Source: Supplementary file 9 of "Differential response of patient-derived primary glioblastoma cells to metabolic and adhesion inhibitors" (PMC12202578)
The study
The authors culture primary glioblastoma cells from tumour regions that differed in 5-ALA fluorescence at surgery (core, rim, margin), and test two drugs: GSK2256098, a focal adhesion kinase inhibitor, and Gboxin, an inhibitor of mitochondrial F0F1 ATP synthase.

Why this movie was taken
It follows line S1, from the strongly fluorescent tumour core of patient B, after Gboxin at a dose near the line's IC50. Cells sit on soft, matrix-coated PDMS (shear modulus about 1.5 kPa). It is a single grey-scale field taken on a Zeiss Axio Observer Z1, with no fluorescent marker described; "strong fluorescent" refers to the source tissue. The methods give one image every 10 min for 48 h, which fits the 289 frames, but no clock is printed and the time since drug addition at the first frame is not stated. The white scale bar has no printed length.

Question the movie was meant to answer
How do the shape, attachment, survival and division of these cells behave over time in Gboxin?

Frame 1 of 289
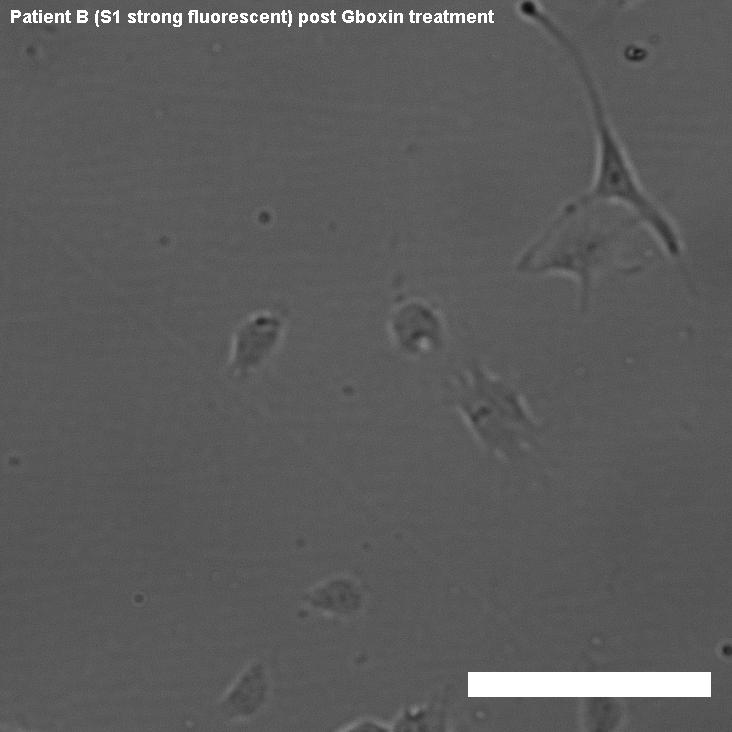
These are tumour cells from a glioblastoma core, living as sparse individuals on a soft, matrix-coated gel. Such cells normally grip matrix through integrin adhesions, push out actin-driven protrusions and pull themselves forward with actomyosin, then round up to divide. All of this consumes ATP, from glycolysis and from mitochondria. In other work, Gboxin, a positively charged compound, accumulates in glioblastoma mitochondria and blocks F0F1 ATP synthase; the movie probes whether these cells can stay attached, move, divide and survive under that block.

At this point most cells are still attached, but their shapes differ widely. One cell is strongly polarised, its slender body drawn into a long process with a swollen tip and a shorter opposite arm. It touches or overlaps a thin, broadly spread neighbour whose concave edges between pointed corners suggest tension between anchoring sites. Another cell bears spiky projections, either filopodia or retraction fibres left by a shrinking edge. Several others are compact, and one is nearly round with a bright inclusion, possibly a vacuole. Rounding could reflect weak spreading on soft gel, early drug stress or approaching mitosis, and a single frame cannot separate these. No cell is visibly dividing or fragmenting, and drug exposure before this frame is unknown, so this is not an untreated baseline.

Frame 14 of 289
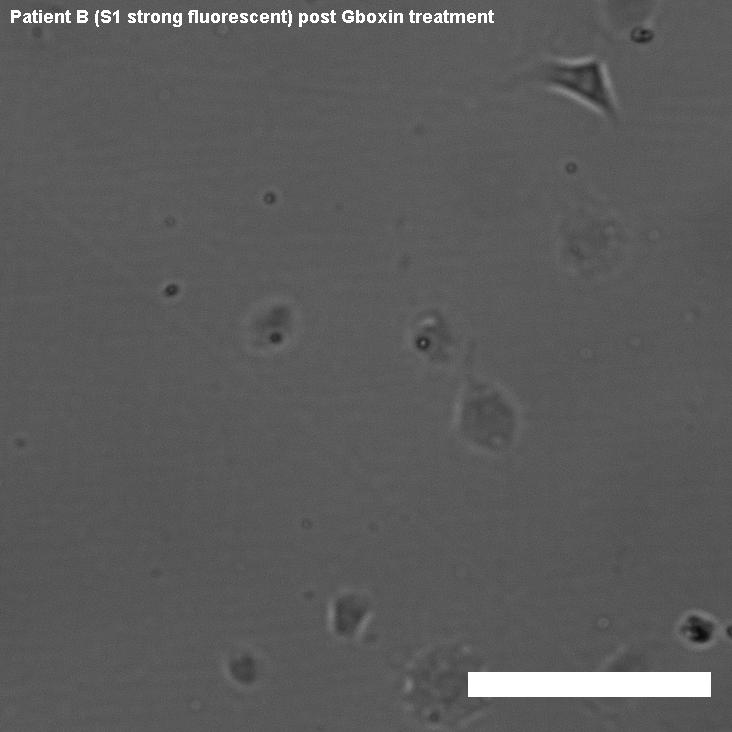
Over roughly two hours most of these cells lose spread area and anchorage, while one still moves vigorously. The polarised cell pulled in both long arms within about 20 minutes, separated from its thin neighbour, then put out several new short processes and crawled away, ending as a compact triangle. It can therefore still power actomyosin contraction and protrusion, probably with glycolytic ATP.

The thin neighbour gradually gave up its pointed corners and became a faint, rounded patch, which suggests failing adhesions and lost tension, though defocus may add to the fading. The spiky cell smoothed and rounded within the first 20 minutes, so its spikes were more likely retraction fibres than exploratory filopodia; it now sends a thin process toward the inclusion-bearing cell. Neither cell has divided, which argues against mitotic rounding.

A large cell is the exception: it comes in from the field's edge and settles as a broad, flat disc with a scalloped margin, so spreading on this gel is still possible. The inclusion-bearing cell also gains a dark particle, which floats in and stays on it from about 80 minutes, a loose body captured rather than one made by the cell.

A dark, granular round cell has appeared near the field's edge, possibly detached and dying. Energy stress from Gboxin could explain the shrinkage, but so could weak grip on soft gel.

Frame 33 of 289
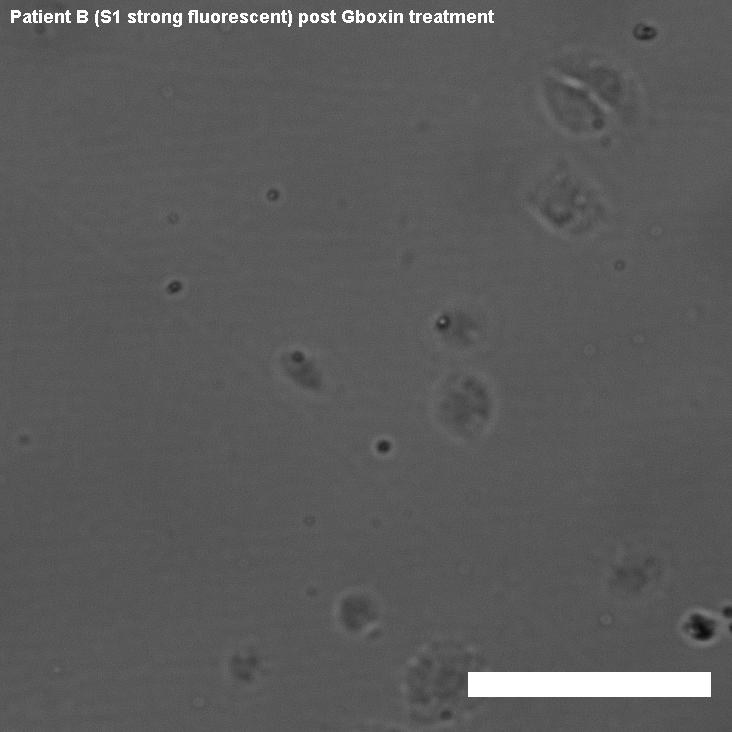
Over about three hours these cells shift to rounder, flatter-contoured shapes but keep moving, so energy supply has not collapsed. The crawling triangular cell reshaped its arms and bowed one edge, as if pulling between anchor points, until a faint neighbour came in from the field's edge. Both then lost their corners and settled side by side along a straight, bright boundary. The pair looks like fresh daughters, but this is contact between two pre-existing cells, not division. Adhesion molecules may be holding them together, though the movie cannot show this.

The faint patch moved toward the pair and now shows more granular detail, which weakens my earlier reading of failing adhesion; defocus probably contributed to its fading. The formerly spiky cell withdrew its thin process, briefly regained corners, then rounded again, so its shape loss is partly reversible. The cell carrying a dark granule also moved and elongated.

No cell divides or newly fragments; the dark granular cell stays unchanged, consistent with death. Glycolysis may sustain the movement, but incomplete ATP-synthase block is also possible.

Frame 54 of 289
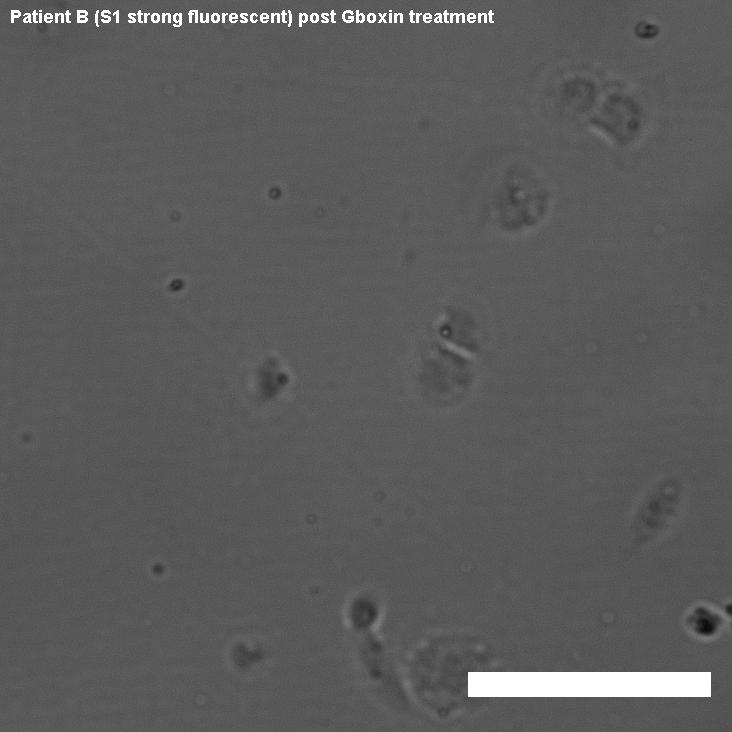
Over about three and a half hours these cells keep migrating, meeting neighbours and rearranging, so they still have usable ATP. The inclusion-bearing cell and the round cell beside it closed the gap between them and, late in the interval, flattened against each other along a straight, bright boundary. This is again contact between existing cells, not cytokinesis.

The first pair shows how temporary such an interface can be: one partner sharpened into a point, the straight boundary disappeared, and the cells ended in a new arrangement, one with a taut concave edge. That weakens my suggestion that adhesion molecules hold them together; any attachment is readily remodelled.

The faint cell near the dark granular one elongated and crawled away from it, while a slender cell entered from the field's edge and stretched between the large spread cell and a compact round one. The granule-bearing cell shortened instead. No cell divides or newly fragments. Glycolysis probably supports this motility, though partial inhibition remains possible.

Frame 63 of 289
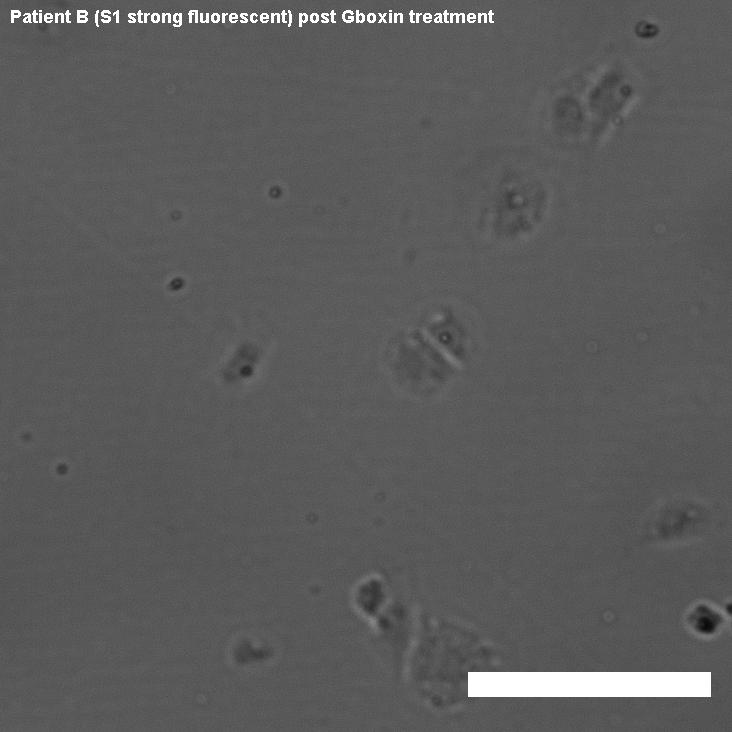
These cells keep turning and reshaping for another 90 minutes, mostly without travelling far, so contraction and protrusion are still powered under Gboxin. The inclusion-bearing cell and its partner hold their straight boundary throughout; it lengthens and swings round as the larger partner broadens. This contact is more durable than the upper pair's was, perhaps through cell-cell adhesion, though simple pressing together would look similar.

In the upper pair, one cell swings its taut edge round to its outer side and elongates, consistent with releasing old anchor points and gripping new ones. The compact round cell by the large spread cell becomes indented within about 10 minutes, flattens against its slender neighbour, then turns lumpy. This argues against it being an inert, dead sphere, but blebbing or early stress remains possible. The slender cell shortens, while the large cell's facing edge straightens.

The granule-bearing cell moves away and lengthens again. No cell visibly divides or newly breaks up.

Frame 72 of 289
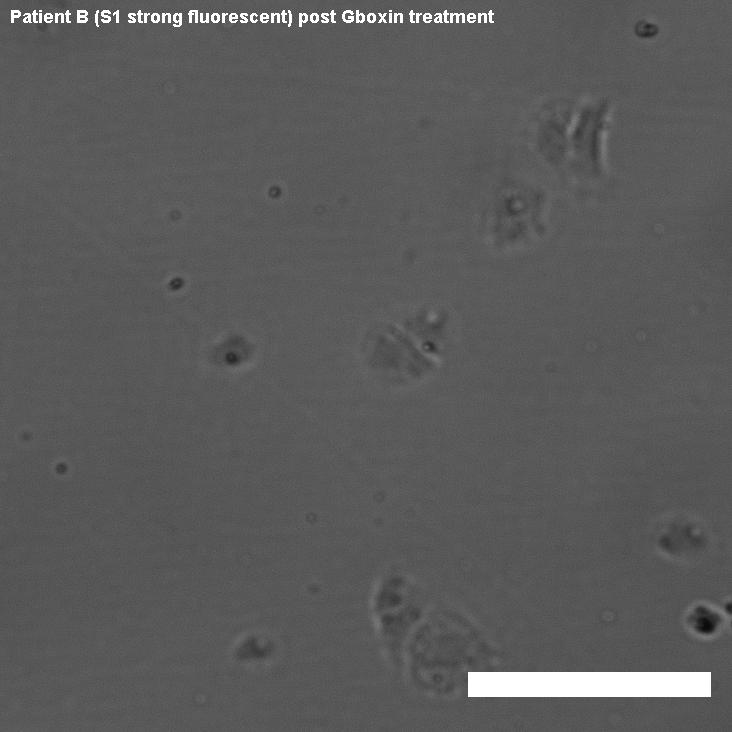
These cells still contract, respread and hold contacts under Gboxin, so energy failure is not yet visible after another 90 minutes. The clearest change is beside the large spread cell. The lumpy round cell loses its bright rim and settles against its slender neighbour until the cleft between them disappears and one smooth, bowed outline encloses both. This recovery makes terminal blebbing less likely. Close apposition or overlap probably explains the shared outline; fusion, or two lobes of one cell all along, cannot be excluded.

In the upper pair, the outer cell narrows into a band with a taut, concave edge while a straight boundary re-forms with its partner, consistent with actomyosin tension between anchored ends. The central pair shifts together across the gel with its boundary intact, which favours real adhesion over chance pressing, though does not prove it.

The granule-bearing cell rounds up within about 40 minutes, then flattens again without dividing. The cell near the dark, unchanged one shortens. No cell divides or newly fragments.

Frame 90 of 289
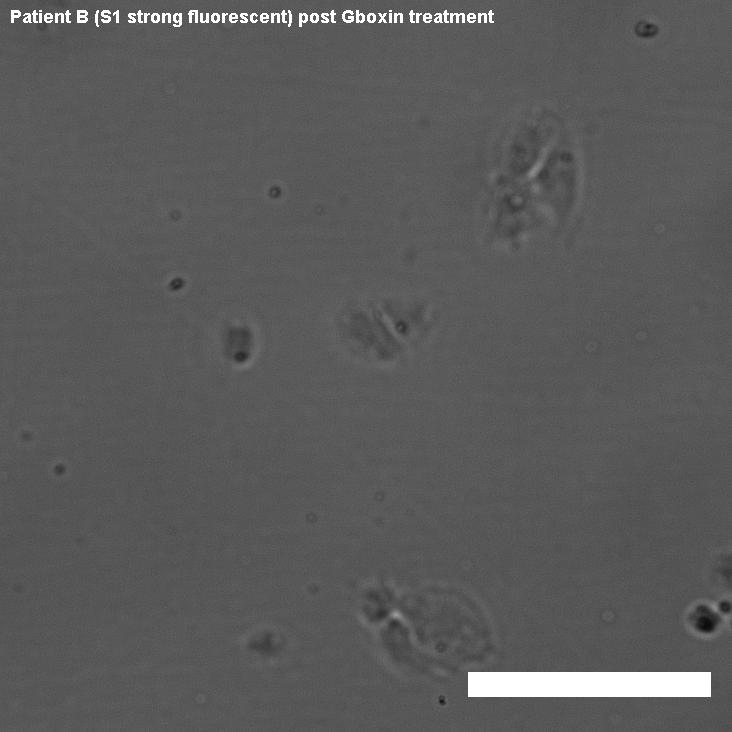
These cells still migrate and remodel contacts after another three hours in Gboxin, so their usable ATP is holding up. The upper pair closes on the granular cell below it, which barely moves, touches it within about an hour and forms a three-cell cluster. As contact forms, the outer cell's taut, concave edge straightens and then bows outward. It probably let go of stretched anchor points and pushed its edge forward, replacing tension with spreading. The bright boundary between the original partners tilts but persists.

Beside the large spread cell, the shared outline breaks up within about 30 minutes: the compact cell bunches, and a bright cleft later separates it from its slender neighbour. This makes fusion unlikely and favours temporary overlap, though a deeply lobed single cell remains possible. The large cell broadens into a smooth oval.

The central pair drifts together with its boundary intact, again favouring adhesion. The cell near the dead-looking one crawls mostly out of view. No cell clearly divides or newly fragments.

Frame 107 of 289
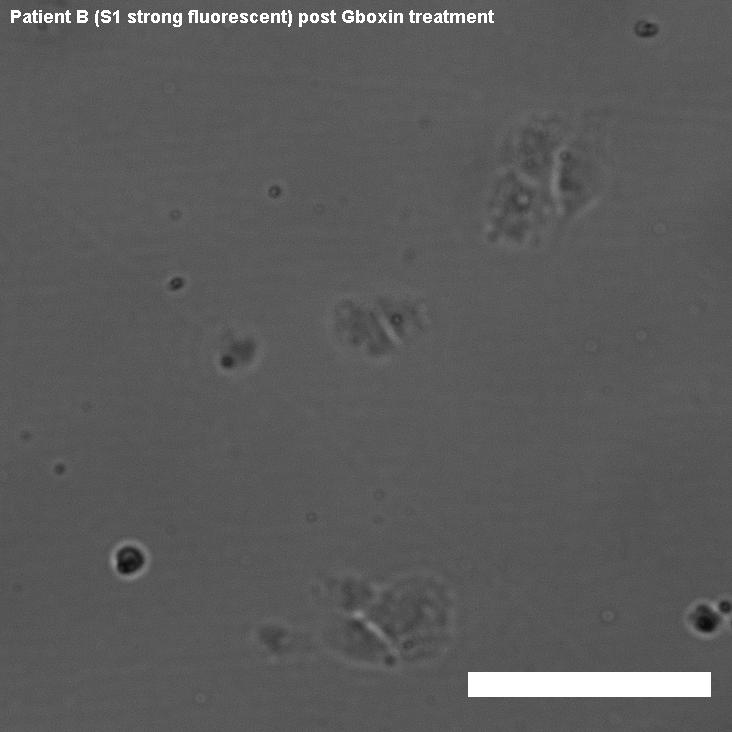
These cells still spread and remodel contacts after nearly three more hours, so Gboxin has not visibly stopped adhesion or force generation in them. In the lower group, the compact cell flattens against its neighbours and the slender cell broadens, lengthening its straight boundary with the large cell. Distinct boundaries now meet between three cell bodies, weakening the idea of one lobed cell. The group shifts toward the small faint cell until their edges nearly meet, consistent with adhesive, tension-bearing contacts.

In the upper cluster, the outer cell first narrows along a straightened boundary, then fans outward, probably by renewed actin-driven protrusion.

A dark, round cell enters from outside the field, travels far within about 30 minutes, then stays fixed. That jump suggests a detached cell carried by fluid before settling; it may be dying, but its history is unseen, so Gboxin cannot be blamed. The central pair stays joined. No attached cell visibly divides or detaches.

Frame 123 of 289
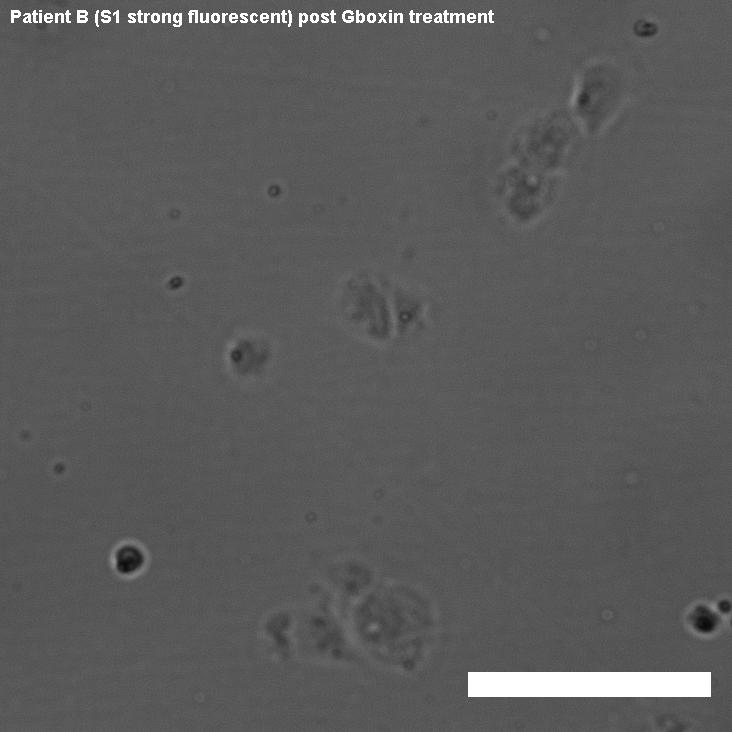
These cells still migrate and exchange neighbours over another 2 hours 40 minutes, so they still have usable ATP under Gboxin. In the upper cluster, the outer cell slides along its partner within about 80 minutes, drawn into a spindle as their long, bright boundary shrinks to contact near one end. It then shortens into an oval, turning the cluster into a chain. This fits forward traction followed by contraction, with the remaining contact either adhesive or simply not yet released.

In the lower group, the slender cell's body shifts to the small faint cell, which hardly moves, and joins it into the cluster. The large cell gathers into a smoother, rounder shape, and its straight, bright boundary with the slender cell curves and dims late on. Tension across that contact has probably fallen, or its steep edges have flattened.

The central pair stays joined while its boundary rotates. The dark round cells remain inert, and no cell visibly divides or newly fragments. In the study's film of this same line before treatment, three cells divided in 134 frames, about 22 hours at the same interval. None dividing here in about 20 hours is therefore suggestive of slowed cycling, though one small field of each cannot prove that Gboxin is the cause.

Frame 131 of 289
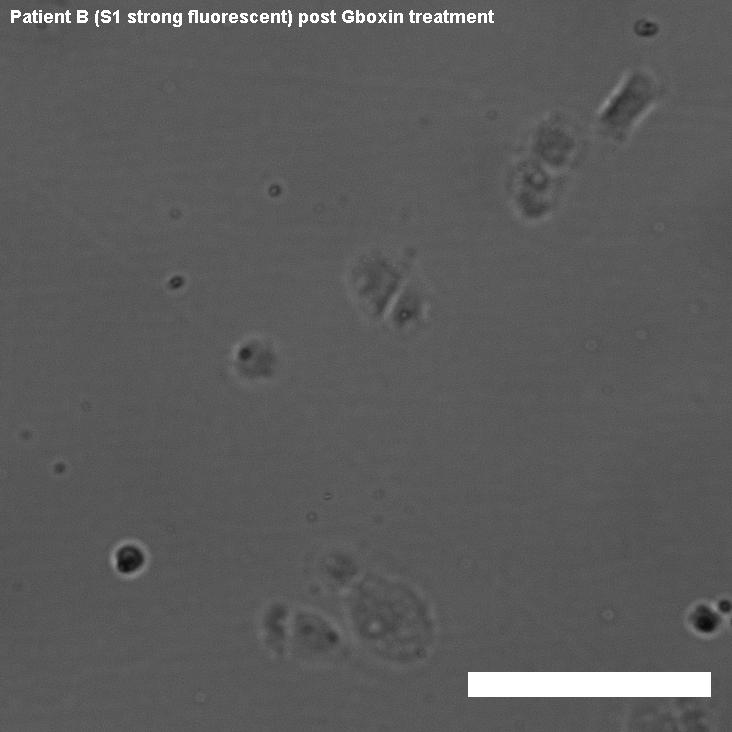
These cells break some contacts and keep others over 80 minutes, so under Gboxin they still generate traction and release adhesions. In the upper chain, the outer cell parts from its partner within about 40 minutes, so last interval's remaining contact was one it could let go. It moves outward while narrowing into a straight-sided band, and its pointed rear end becomes blunt. This fits pulling from the front followed by rear retraction. The two cells left behind gather into rounder bodies, and a notch and brighter boundary appear between them, probably as their edges steepen with lost spreading.

In the lower group, the slender cell draws its upper flank away from the large cell, opening a wedge-shaped gap, but its tapered end stays close against the large cell's edge. A bright boundary meanwhile marks its contact with the small faint cell. It is shifting its grip between partners without fully leaving either.

The central pair's boundary tilts further but holds. A granular cell edges in at the field's border. The dark round cells stay inert, and no cell divides or fragments.

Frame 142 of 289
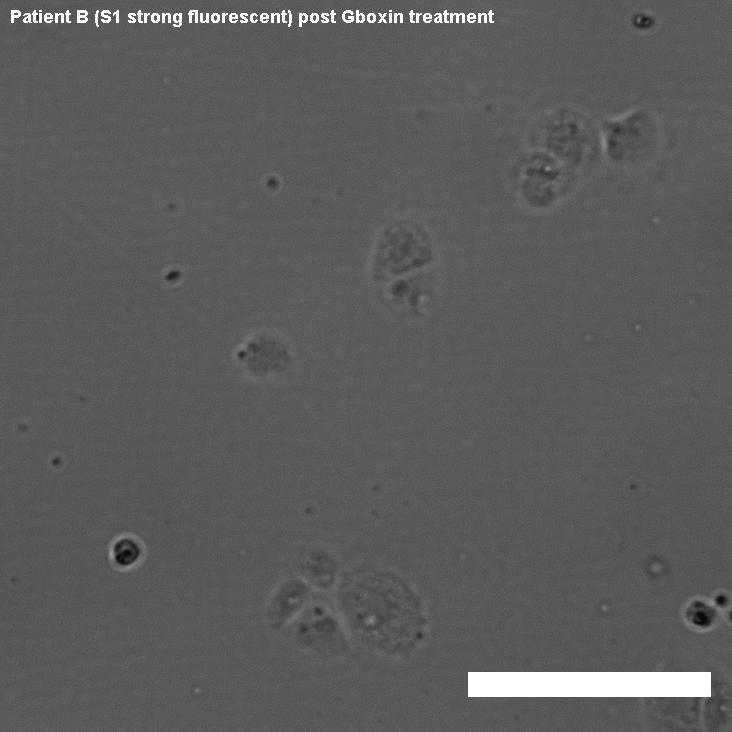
These cells reverse direction and broaden contacts they had been loosening, so under Gboxin their adhesion and traction remain switchable over 110 minutes. The outer cell of the upper cluster abandons its outward band shape within about 20 minutes, shortens and swings back toward the pair. It fans into a rounded far side with a taut, concave edge facing them across a narrow gap. Its polarity has probably been reset, though contact is not clearly re-established.

In the lower group, the slender cell broadens against the large cell again within about an hour while keeping its contact with the small faint cell, and the compact cell joins them. Bright boundaries now meet in a four-cell cluster around a pale wedge.

The central pair's boundary rotates strongly but holds, further favouring adhesion. The granule-bearing cell spreads wider. The late, coarser granularity across all cells fits a focus change, not sudden stress. A boundary between two cells appears at the field's border, but no division is seen.

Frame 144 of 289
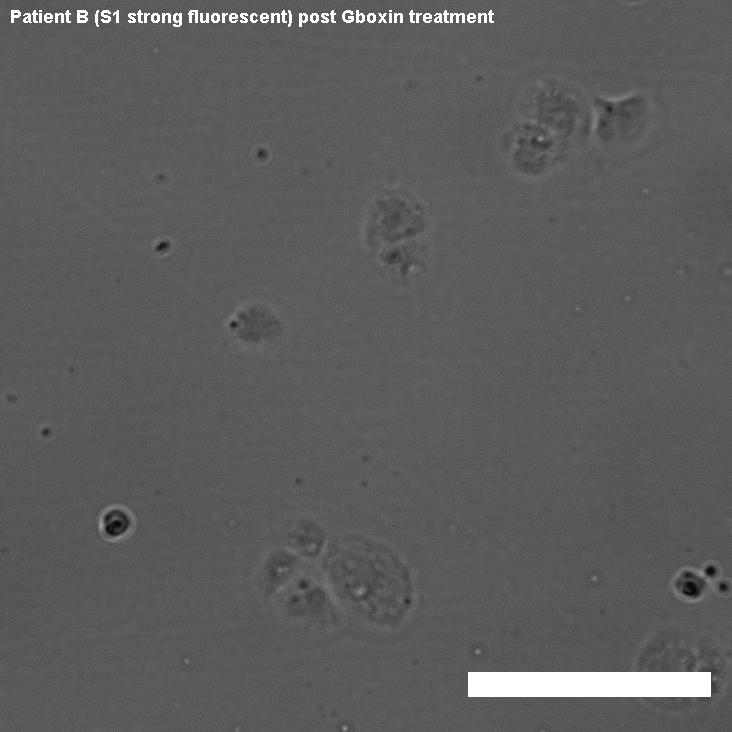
These cells mostly hold position and keep their contacts over 20 minutes. Their common displacement is stage drift, shared by the inert round cells and debris, so it is not migration.

The outer cell of the upper cluster is the clearest exception. Its upper edge, nearly straight before, bows inward between two sharper corners, while the gap to the pair stays very narrow. It is probably pulling actomyosin-loaded edges between a few anchor points as it continues the reset of polarity begun last interval. Whether it truly touches the pair remains unclear.

In the lower group, all four cells stay clustered and the large cell's outline looks somewhat smoother, though focus may contribute. The central pair also stays joined. The drift reveals more of the two cells at the field's border, which share one rounded outline with a fainter boundary between them; they could be recent daughters or simply neighbours in contact. No cell visibly divides, detaches or fragments, so Gboxin causes no abrupt failure here.

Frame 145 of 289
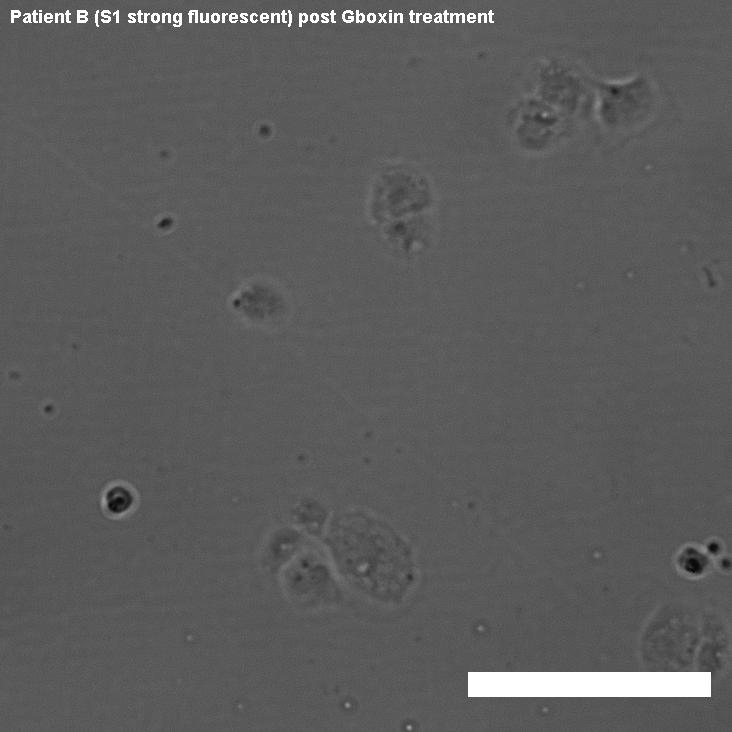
These cells keep their shapes and contacts over this single 10-minute step, so Gboxin triggers no sudden loss of adhesion. The whole field jumps together, inert round cells and debris included, so this is stage drift rather than migration, and a slight focus change accompanies it.

The outer cell of the upper cluster keeps its taut, concave edge, and its inner corner now seems drawn out toward the pair's margin. It may be gripping there and holding tension between that point and its far corner, but true contact is still unproven.

In the lower group, one smaller cell beside the large cell shows a rounder, brighter outline. Its edge may have steepened as it contracted slightly, though focus could produce the same look. The central pair stays joined.

The two cells at the field's border now show a clear boundary with a shallow notch, confirming two bodies, but whether they are daughters or neighbours remains open. No cell visibly divides, detaches or fragments.

